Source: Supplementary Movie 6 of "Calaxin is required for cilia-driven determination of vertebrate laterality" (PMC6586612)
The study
Calaxin (gene Efcab1) is a calcium-binding protein associated with outer-arm dynein, the motor of motile cilia. The authors made knockout mice and zebrafish and examined the structure and motility of their cilia and sperm flagella.

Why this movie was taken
It belongs to a pair of movies (5 and 6) on fluid flow driven by the multiciliated lining of the mouse trachea. The genotype is not printed in the frames; from the movie order this one is most likely the Efcab1−/− knockout and Movie 5 the control. The trachea was opened on its dorsal side, cut into pieces of about 3 mm and kept in culture medium. Bright dots are 1 µm fluorescent beads added as flow tracers; the grey background is the tissue. Single panel, fluorescence microscopy, 20× objective. The methods give recording at 200 frames per second, but the frame interval of this file is not stated. The scale bar is unlabelled; it is probably 50 µm, as in the matching figure.

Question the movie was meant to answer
How do beads move over the tracheal surface in this animal, in what direction and how fast?

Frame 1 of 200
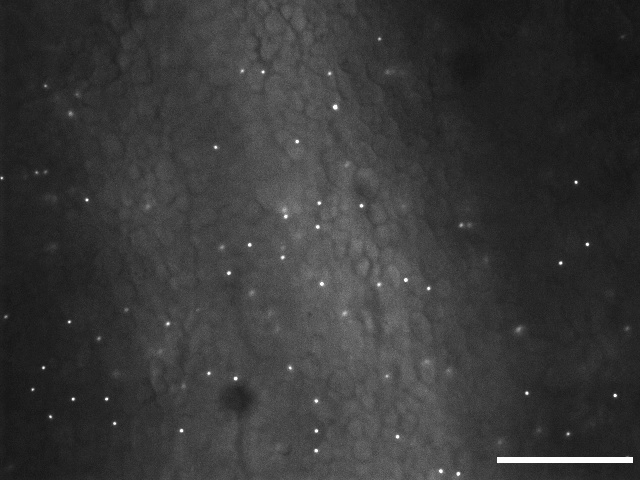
The trachea's inner surface is a sheet of multiciliated cells interspersed with secretory cells, seen here face-on as a pavement of rounded outlines about 5-8 µm across if the bar is 50 µm. In a healthy airway, each multiciliated cell carries a couple of hundred cilia. Outer-arm dyneins slide the doublet microtubules and largely set beat frequency, while the cells' shared planar polarity aligns the strokes so that fluid and mucus move toward the larynx. Calaxin binds calcium and associates with the outer arm; in *Ciona* sperm it adjusts the flagellar waveform when calcium rises. This tissue is probably from the Efcab1 knockout, so the beads ask whether tracheal cilia can still propel fluid without calaxin, how fast and in which direction.

The epithelium looks continuous in the central band where its cell borders can be made out, so any change in flow need not come from gross loss of the lining. Individual cilia are not resolved. Beads are scattered over the tissue, some sharp and others blurred, so they probably sample fluid at several heights above the cilia, where speeds should differ. Most sharp beads are round rather than streaked, but with a very short exposure that does not mean the fluid is still: one frame cannot reveal flow.

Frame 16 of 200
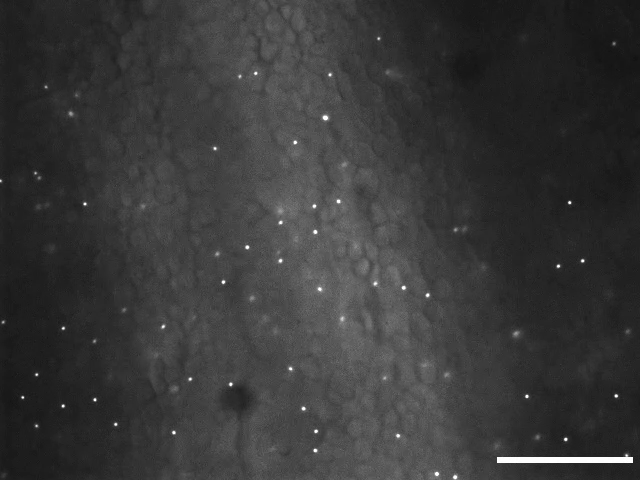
The epithelium is still moving fluid: most beads shift the same general way while the cell borders beneath them stay put, so this is flow over the tissue rather than drift of the specimen. Cilia beating with at least roughly shared polarity would explain it, although bulk movement of the medium could contribute. If this is the Efcab1 knockout, loss of calaxin has not abolished transport here.

The flow is uneven. The fastest beads travel about 8 µm over these 15 frame intervals (assuming the 50 µm bar), many cover only 1-4 µm, and a few barely move. Beads that stay put are probably stuck to mucus or the cell surface, or in slow fluid. Headings also vary: some beads run nearly along the bright epithelial band, others cut across it, possibly reflecting local differences in ciliary density, alignment or height. Single beads jitter by about 0.2 µm from frame to frame, as much as or more than the net flow carries most of them in that time, so the drift only stands out over many frames; Brownian motion and unresolved ciliary agitation probably both contribute. Actual speed needs the frame interval, and the larynx side is not marked.

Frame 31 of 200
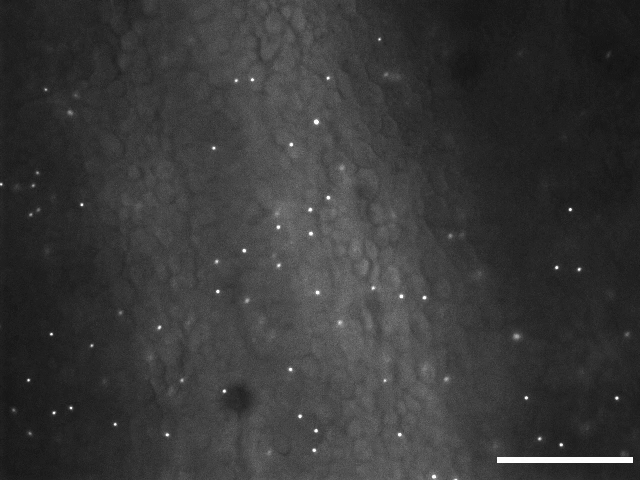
The epithelium keeps driving a slow, steady current: nearly all moving beads still travel the same general way, obliquely across the bright band with a component along it, while the cell borders stay fixed. Most cover about 1-4 µm over these 15 frame intervals, again taking the bar as 50 µm, and the fastest about 9 µm. That fastest bead, on the downstream flank, gains about 3 µm in each of two single-frame steps, near frames 24 and 29, both downstream. Directed steps of that size are hard to explain by Brownian jitter, though jitter could contribute to the wobbling paths of slow beads.

Speed changes sharply over short distances: the fastest bead lies only about 12 µm from one that hardly moves. Height above the cilia, adhesion to mucus, or patchy ciliation could each do this, and the beads cannot separate them. If this is the knockout, ciliary motors probably still generate useful strokes without calaxin. In calaxin-null mice, tracheal cilia are reported to beat abnormally although their outer arms look mostly intact by conventional electron microscopy (PMC10139691), so outer arms may well still be working here; that is not visible.

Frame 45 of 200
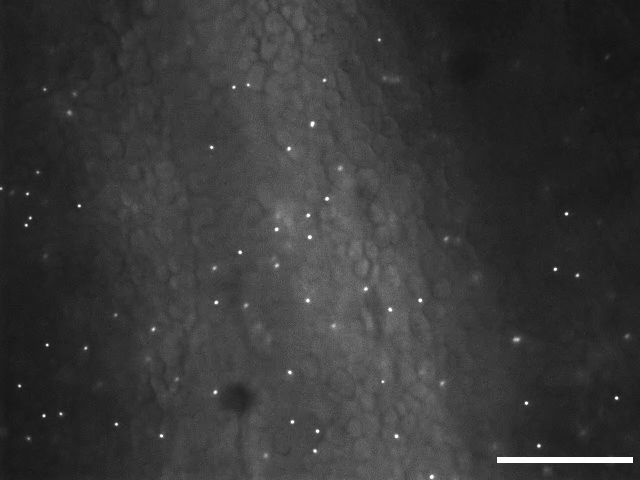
The lining keeps pushing fluid the same general way, but the push is not perfectly steady at the scale of single beads. Over these 14 frame intervals the fastest clear tracer over the band gains about 6-7 µm (taking the bar as 50 µm), in spurts separated by near pauses. Another, about 30 µm away, advances, stalls and slips slightly back, then moves on, about 5 µm in all, while a tracer between them glides smoothly.

The backward slip is only about half a micrometre over several frames, little more than the random jitter of slow beads here, so Brownian motion is enough to explain it and it need not mark ciliary recovery strokes. The forward spurts are larger; uneven pushing near the ciliary tips or brief contact with mucus could contribute, and without the frame interval they cannot be matched to a beat frequency.

Headings still differ locally: one bead runs mostly along the tissue band and another almost straight across it, while a few stay nearly fixed. Net transport persists, whatever its source.

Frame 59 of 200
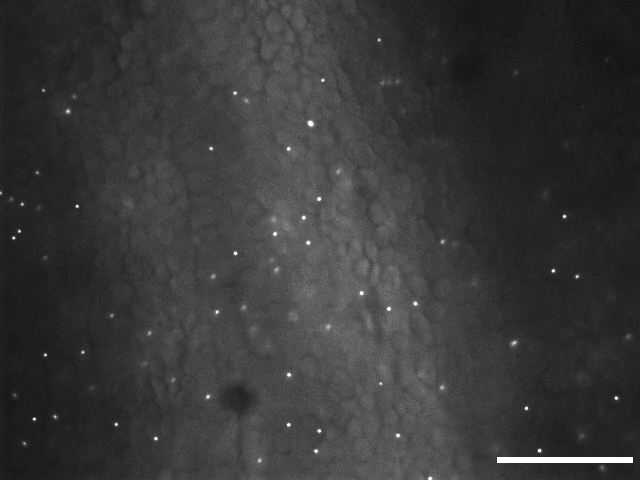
The ciliated lining still drives net flow in the same general direction, and beads now also move vertically, so the current is not a flat sheet sliding over the cells. One tracer near the middle of the tissue barely moves until about frame 50, then shifts abruptly and blurs as it leaves the focal plane, ending about 8 µm away (taking the bar as 50 µm). It may have been held by mucus or slow fluid close to the cilia, then released or lifted into faster fluid. The blur alone does not show whether it rose or sank.

A second tracer also blurs while covering about 6 µm, although a sharp neighbour that began only about 5 µm away moves roughly 2 µm. This supports height as one source of the uneven speeds, without excluding adhesion or patchy ciliation. Elsewhere, two adjacent beads advance together by 6-7 µm, as expected if they share a local stream, while several others remain almost fixed.

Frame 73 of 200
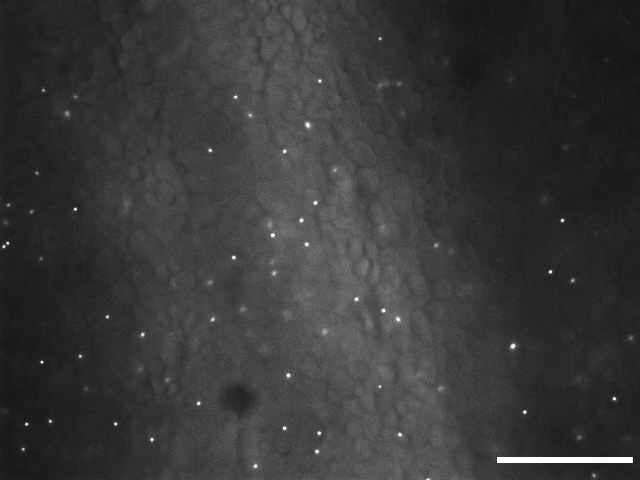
The epithelium is still driving net transport without obvious slowing: the fastest clear tracer over the band covers about 8-9 µm in 14 frame intervals (taking the bar as 50 µm), much as at the start. It moves first mostly across the tissue band, then gains about 4-5 µm more along the band in a single frame step, between frames 70 and 71, and almost stops, slightly blurred. That step is about twenty times the usual frame-to-frame movement, points downstream, and is not shared by a sharp bead only a few micrometres away. This rules out ordinary Brownian motion or a pulse of the whole medium and favours a direct push from nearby cilia, or sudden release from mucus, probably with a change in height.

A tracer on the downstream flank also covers about 9 µm; it surges about 3 µm in one frame step near frame 66 and goes out of focus as it does so. Beads about 10-20 µm from the fast band tracer advance only 2-3 µm. Upstream, one tracer runs about 5 µm almost along the band while its neighbour covers under 2 µm. Such differences probably reflect local stroke direction or bead height. Several beads remain fixed, probably adherent.

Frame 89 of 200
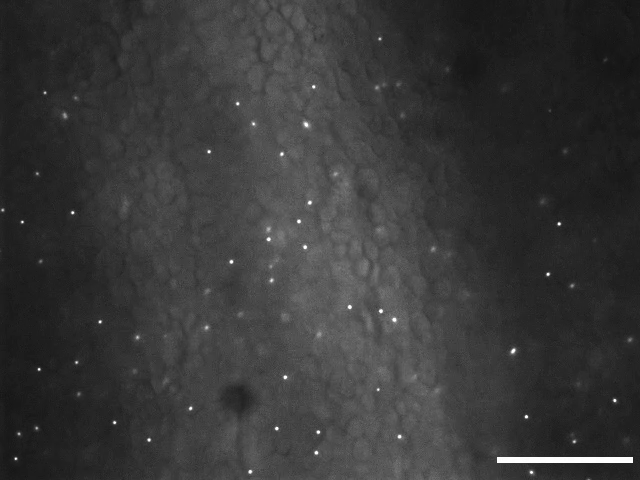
The epithelium keeps up net transport, but the fastest clear tracers now cover only about 5 µm over 16 frame intervals (taking the bar as 50 µm), against 8-9 µm over the previous 14. Most moving beads still cover 1-4 µm, so this need not mean the cilia have slowed. The few fast beads may simply have left the view or changed height. Several tracers over the band now creep forward fairly evenly, so spurts are not a constant feature.

Neighbouring beads share local streams. Three tracers far out on the downstream flank of the band travel 4-5 µm together on similar headings. Near its upstream end, a pair about 9 µm apart runs almost along the tissue, while a bead about 30 µm away cuts across it by a similar distance. Such paired turning argues against independent Brownian wandering and probably reflects stroke direction varying between patches of ciliated cells, although tissue curvature or medium currents could also bend the flow.

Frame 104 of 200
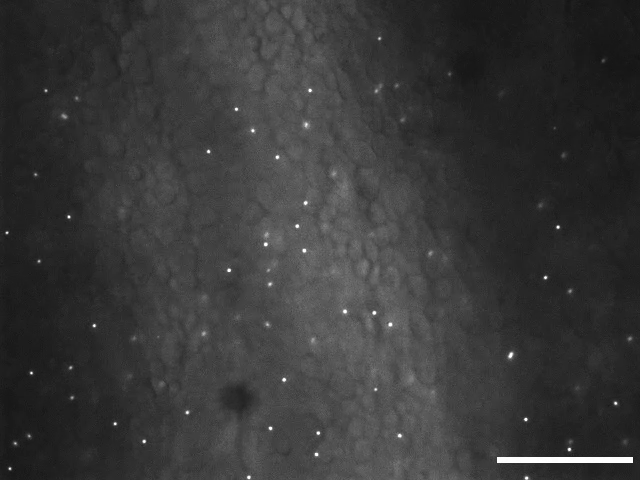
The epithelium keeps transporting fluid with no sign of a lasting slowdown: the fastest clear tracer, far out on the downstream flank, glides about 7 µm in 15 frame intervals (taking the bar as 50 µm), against about 5 µm before. This supports the view that earlier dips reflect which beads are in view and at what height, rather than failing cilia. Most beads over the band still cover only 1-3 µm.

The tracer over the tissue that left focus around frames 50-59 now returns. While blurred it crept only about 2-3 µm between frames 59 and 97; it then advances some 6-7 µm and sharpens, more than half of that in one downstream frame step near frame 102. So it moved fast only while leaving and re-entering the focal plane and slowly while away from it, which fits moving between a slow and a fast layer, although a ciliary push or release from mucus could look similar. About 25-30 µm away, another bead runs some 3 µm along the band, mostly before frame 97, then nearly stops. Their fast phases do not coincide, so a global pulse of the medium is an unlikely cause; local ciliary activity, height or adhesion fits better.

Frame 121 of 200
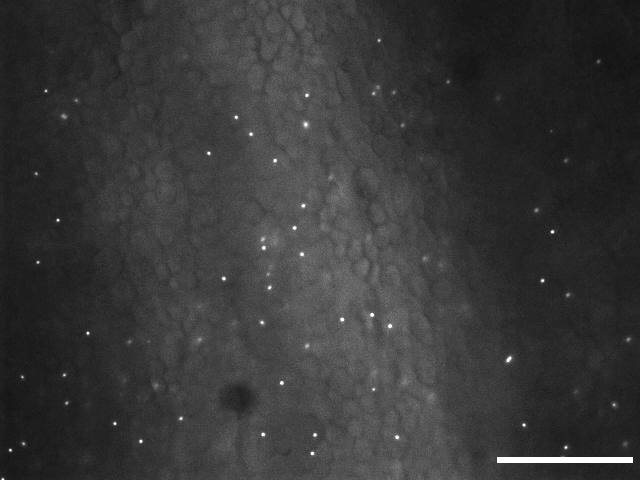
The epithelium still carries fluid the same general way, but this interval has no really fast tracers: the quickest cover only about 4 µm over 17 frame intervals (taking the bar as 50 µm). Most moving beads still cover 1-4 µm, so this does not establish that the cilia have slowed.

A regional pattern is clearer now. On the downstream flank, a loose group of tracers travels together by about 3-4 µm on similar headings, while most beads over the central band advance only 1-2 µm. The flank tissue is out of focus, so the sharp beads there probably ride at a different height above the cilia, perhaps clear of mucus and ciliary drag. Height cannot be the whole story, because sharp beads on the opposite flank cover under 3 µm, and many only 1-2 µm. Over the band, one bead advances about 3 µm mostly along the tissue, while two neighbours 11-17 µm away move 1 µm or less, so local adhesion or uneven ciliary drive remains likely.

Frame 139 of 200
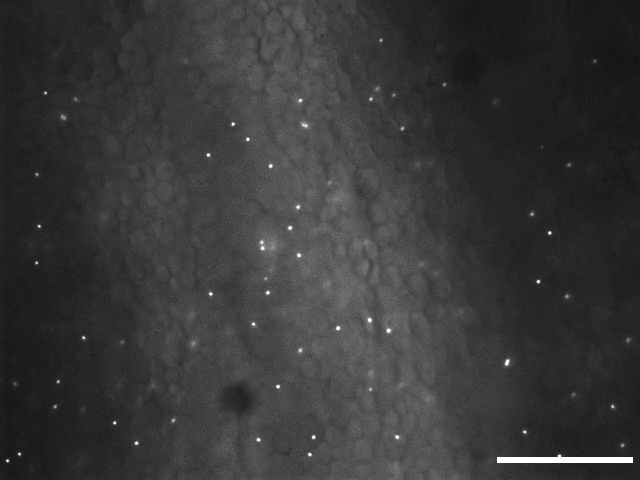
The epithelium still drives net flow, and fast tracers have reappeared, so their absence in the last interval probably did not mean failing cilia. Taking the bar as 50 µm, one bead over the band and another on the downstream flank each cover about 7 µm in 18 frame intervals, while most moving beads cover 1-4 µm.

The bead over the band creeps about 1 µm by frame 127, advances nearly 4 µm by 133, almost pauses, then makes another 2-3 µm step by 139. This stop-and-go fits intermittent contact with mucus or cilia, or changes in height. It stays sharp, so a large height change is unlikely.

The flank bead runs almost straight across between two beads under 20 µm away that barely move. Those are probably adherent, because uniform flow would carry all three. A faint tracer on the opposite flank also seems to travel about 7 µm, more along the band, which weakens my earlier contrast between flanks.

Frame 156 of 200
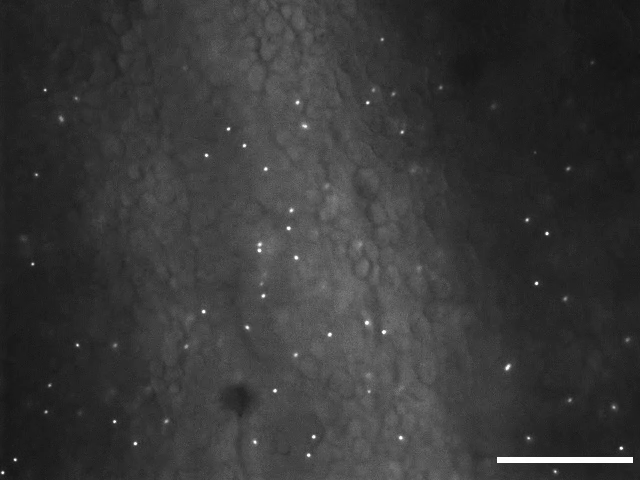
The epithelium sustains net transport, with the fastest clear tracers still covering about 6-7 µm in 17 frame intervals (taking the bar as 50 µm). One of them, over the band, runs largely along the tissue until about frame 150 and then nearly stops, so its average hides a burst. It remains sharp, which again makes brief contact with mucus or cilia more likely than a large change in height. A tracer on the downstream flank also covers about 7 µm but blurs late in its run, so vertical movement still contributes there.

A group lower on that flank advances together by about 3-4.5 µm, whereas two beads over the band about 8 µm apart move roughly 2.7 and 0.5 µm. On the opposite flank, one bead travels about 2.5 µm along the band but slants away from the usual cross-band heading. It probably sits in a local eddy or over differently oriented strokes, so "the same general way" describes most moving beads, not all.

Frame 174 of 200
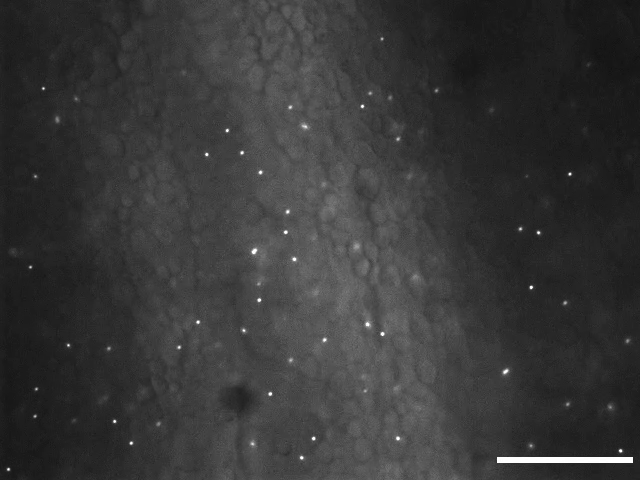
The epithelium still drives net flow. Taking the bar as 50 µm, the quickest bright tracers cover only about 4-5 µm in 18 frame intervals and most moving beads 1-3 µm, but transport has not really lulled: a faint tracer on the opposite flank runs about 9 µm, and the blurred one on the downstream flank about 6 µm. Bright, sharp beads alone therefore underestimate the fastest flow.

Slowness is not fixed to one place. The two band beads that moved unequally in the last interval now cover similar distances, about 1.5-1.8 µm, so the slower one was not permanently tethered. Further upstream, two beads about 8-9 µm apart that had kept pace now separate in speed, about 2.8 against 0.7 µm. Intermittent contact with mucus or uneven drive fits this better than a permanent patch. Direction is more stable: on the opposite flank, the bead with the unusual slant keeps that heading, and another lower down shares it, favouring a lasting local current over Brownian wandering. Two others nearby, about 9 µm apart, converge as one runs along the band and the other cuts across.

Over the band, a close pair closes from about 2 µm apart until their images overlap, mostly between frames 162 and 168. They may be touching, held by mucus, or passing at different heights; overlap alone cannot tell.

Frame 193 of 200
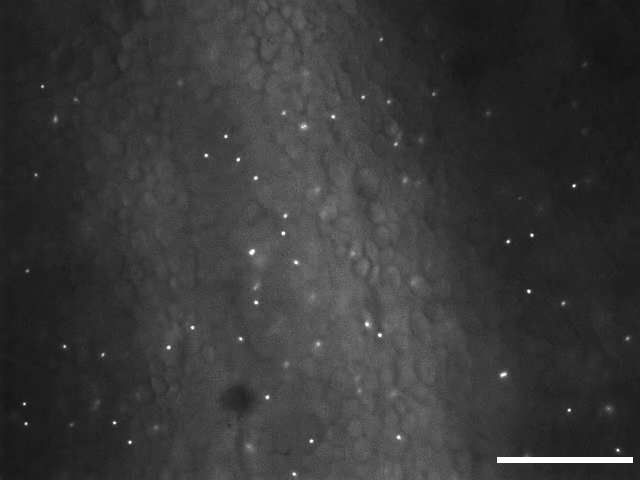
The epithelium still drives net flow, with no sign of failing cilia. Taking the bar as 50 µm, one tracer over the band covers about 11 µm in 19 frame intervals, the longest run so far, cutting mainly across the tissue. About 7 µm of that comes between frames 180 and 187, with slower creep on either side. It stays sharp, so brief release from mucus or an uneven local push is likelier than a large change in height.

Most moving beads still cover 1-4 µm. On the opposite flank, one runs nearly 7 µm rather steadily, while a neighbour about 7 µm away covers under 3 µm; the faint tracer there keeps up its fast run with another 8-9 µm, and the bead with the unusual slant keeps its heading for nearly 5 µm.

The close pair stays together, shifting by less than 1 µm. That weakens the idea that they were passing at different heights and favours contact or a shared mucus tether.

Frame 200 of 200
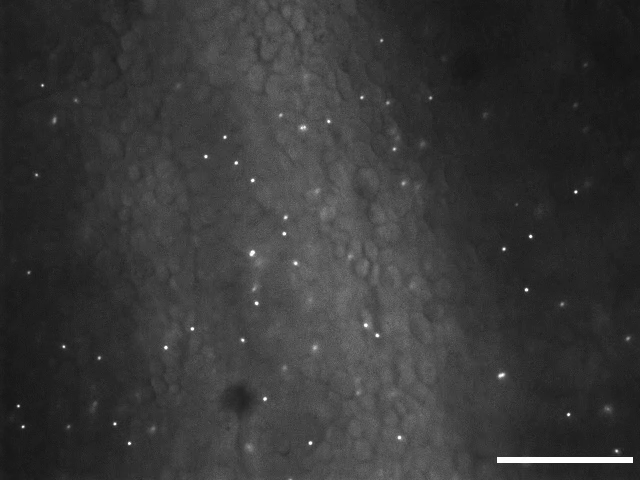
The epithelium is still driving net flow as the recording ends, with no sign of failing cilia. Over these 7 frame intervals (taking the bar as 50 µm), the fastest clear tracer, on the opposite flank, covers about 3 µm quite steadily. Most moving beads cover 1-2 µm, within the earlier range per frame.

The local pattern persists. The fastest bead's neighbour, 9 µm away, moves less than 1 µm, and the bead with the unusual slant keeps its heading for about 2.4 µm. Over the band, close doublets stay together and barely shift, consistent with tethering.

If this is the knockout, its cilia probably still produce coordinated, net-propulsive strokes without calaxin, although bulk medium flow is not excluded. If every frame of a 200-per-second recording was kept, the fastest bead moves at about 80 µm/s, but the interval is unconfirmed. Whether transport is impaired needs the control, and its direction relative to the larynx remains unknown.

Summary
Tracheal multiciliated cells propel fluid when outer- and inner-arm dyneins bend their cilia and planar polarity aligns the strokes. Here the epithelium stays intact and in place while beads above it drift obliquely across the bright tissue band, with a component along it. Of 113 tracked beads that moved more than 2 µm (taking the bar as 50 µm), none went against this direction. Net transport is present by frame 16 and continues to frame 200: 35 moving beads followed throughout cover on average about 6, 5.5, 5.5 and 5 µm in successive quarters, so there is no marked slowdown. One sharp tracer over the band advances about 21 µm in all, whereas a bead on the downstream flank stays fixed.

Transport is locally uneven. Some tracers surge and pause (frames 24–31, 66–71, 127–139, 180–187), some leave or re-enter focus (50–59, 97–104, 145–156), and neighbours often differ severalfold in speed, though not always the same ones. Fast beads are scarce in frames 104–121 only. Bead height, mucus contact and patchy ciliary drive probably all contribute. Cilia and mucus are not resolved, and bulk medium flow is not excluded.

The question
Beads move in one shared direction throughout (frames 1, 45, 104, 156 and 200), most covering 1–4 µm per roughly 15 frames and the fastest 7–11 µm. The typical moving bead gains about 0.13 µm per frame. In the paired Movie 5, probably the control, beads head the same way with equal coherence but typically gain about 0.26 µm per frame, twice as much. If this is the knockout and both files have the same frame interval, transport without calaxin keeps its direction but runs at about half speed; one field each, with unequal bead heights, makes this suggestive only. Abnormal tracheal ciliary motility has been reported in calaxin-null mice (PMC10139691).

If every frame at 200 per second was kept, the typical speeds are about 26 µm/s here and 53 µm/s in Movie 5, the latter close to a published wild-type mouse value of about 47 µm/s (PMC8008965). The interval and scale remain unconfirmed, and direction relative to the larynx is unmarked.

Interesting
1. Bright beads make eight single-frame steps of 2.6–4.6 µm (frames 24–149), against a typical 0.2 µm. All eight point downstream, and several coincide with a focus change. Beads probably dip into or leave the ciliary layer and are struck by effective strokes (moderate confidence); release from mucus is the alternative. Side-view imaging of beads and cilia together would decide.

2. On the flank opposite the downstream side, one tracer runs mostly along the band early (frames 1–45) and later mostly across it (156–200). A second bead, coming into focus upstream, reaches by frame 200 almost exactly where the first began, heading along the band. The curved path therefore looks like a lasting feature of the flow (moderate confidence), set by stroke direction or tissue curvature. Mapping basal-foot orientation beneath tracked beads would distinguish these.

3. A bright tracer over the band covers about 10 µm by frame 45, then only about 4 µm by frame 200. It is about twice as bright as a typical single bead from the start and later resolves into two, so it was probably a pair all along that turned into view. Mucus may have caught it (low to moderate confidence), though slower fluid could do the same. A tracer on the opposite flank slows similarly, from about 12 µm in frames 1–45 to about 2 µm in 156–200, while dimming by half, which hints at a change in height. Labelling mucus, with three-dimensional tracking, would separate these.

